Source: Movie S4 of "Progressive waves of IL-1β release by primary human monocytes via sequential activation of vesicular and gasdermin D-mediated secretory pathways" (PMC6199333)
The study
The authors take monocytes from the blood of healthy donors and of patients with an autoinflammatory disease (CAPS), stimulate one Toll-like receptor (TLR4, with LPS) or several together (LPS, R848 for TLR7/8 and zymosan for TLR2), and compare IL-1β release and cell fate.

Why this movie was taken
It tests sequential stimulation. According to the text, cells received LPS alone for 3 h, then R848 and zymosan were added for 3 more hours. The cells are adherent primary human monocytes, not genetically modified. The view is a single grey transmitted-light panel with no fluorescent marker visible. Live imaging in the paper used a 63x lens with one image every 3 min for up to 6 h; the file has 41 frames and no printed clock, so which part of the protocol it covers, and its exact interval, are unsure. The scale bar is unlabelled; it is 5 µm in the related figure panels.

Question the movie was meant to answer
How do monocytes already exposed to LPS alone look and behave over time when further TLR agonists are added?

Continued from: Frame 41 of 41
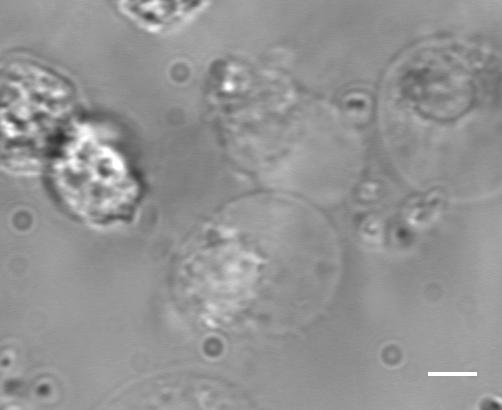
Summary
Primary monocytes sense microbial products through TLRs and make pro-IL-1β. Inflammasome-activated caspase-1 can then mature it and open gasdermin D pores; none of this is visible here. The movie shows the cells' mechanical state. At 3 min per frame it would last about 2 h, but the interval is unsure.

In frames 1–9 the monocytes crawl, ruffle and round reversibly. The isolated cell then balloons (frames 9–10) and never retracts. The pale lower-edge cell loses its flat, angular, changing margin (11–12), becomes smoothly domed (13–15) and then stops rearranging, so it probably dies too, although only its edge is in view. The central pair keeps remodelling, the lower cell contracting and re-spreading between frames 22 and 31. That cell then pales (32) and balloons (33–34), and the upper cell follows (37–38). The isolated and central cells each end as a clear, smooth membrane beside a granular or nuclear remnant, probably because water entered through a leaky membrane. The left neighbour and the cell beyond it remain granular and change shape to frame 41.

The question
Partly. If this covers the period after R848 and zymosan addition, LPS-exposed monocytes stay motile for varying times, then some die with a lytic, pyroptosis-like appearance. Three cells swell irreversibly (from frames 9–10, 33–34 and 38), and a fourth at the lower edge probably does so at frames 11–15, while the left neighbour and the cell beyond it still look intact at frame 41. Added agonists therefore do not visibly protect every cell.

The movie cannot show whether they caused, hastened or reduced death: addition is unmarked, there is no LPS-only or simultaneous-stimulation comparison within it, and few cells are in view. Movies from the same study differ (in Movie S1 at least three cells turn smooth and pale within a few frames, while the rounded monocytes in Movie S3 stay refractile and motile throughout), but I could not establish their conditions. There is no readout of membrane permeability, caspase-1 or IL-1β, and zymosan uptake is never demonstrated.

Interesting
1. Movement stops as the membrane lifts, yet the balloon lasts. In each dying cell, shape change from frame to frame falls to almost nothing within a few frames of swelling. The first balloon keeps its outline for about 31 frames and creeps outward by about 2 µm. In mouse macrophages, permeabilisation, loss of movement and swelling come together and can precede lysis (PMC5682879); in human macrophages, silencing NINJ1 prolongs ballooning (PMC9754625). I am confident of the persistence, but not of the mechanism, and an intact outline does not exclude leakage. Test with a small impermeant dye, LDH release and NINJ1 blockade.

2. The deaths fall in two clusters, at frames 9–15 and 32–38. The later two cells are neighbours, so released ATP or contact could pass death on. The earlier two lie far apart, however, and the left neighbour survives close to the dying pair, so shared stimulation or chance is equally plausible. Confidence is low. Test by mapping death times across many cells, with apyrase, P2X7 blockade or sparse plating.

3. The lower cell alternates contraction and spreading repeatedly before ballooning. This could be ordinary motility or early ion-flux stress weakening the cortex. The surviving left neighbour changes about as much from frame to frame, which favours ordinary motility; the sudden paling one frame before the balloon's first fringe is a better candidate for the first failure. Test with calcium and F-actin reporters plus a permeability dye, comparing dying cells with survivors and with caspase-1 inhibition.

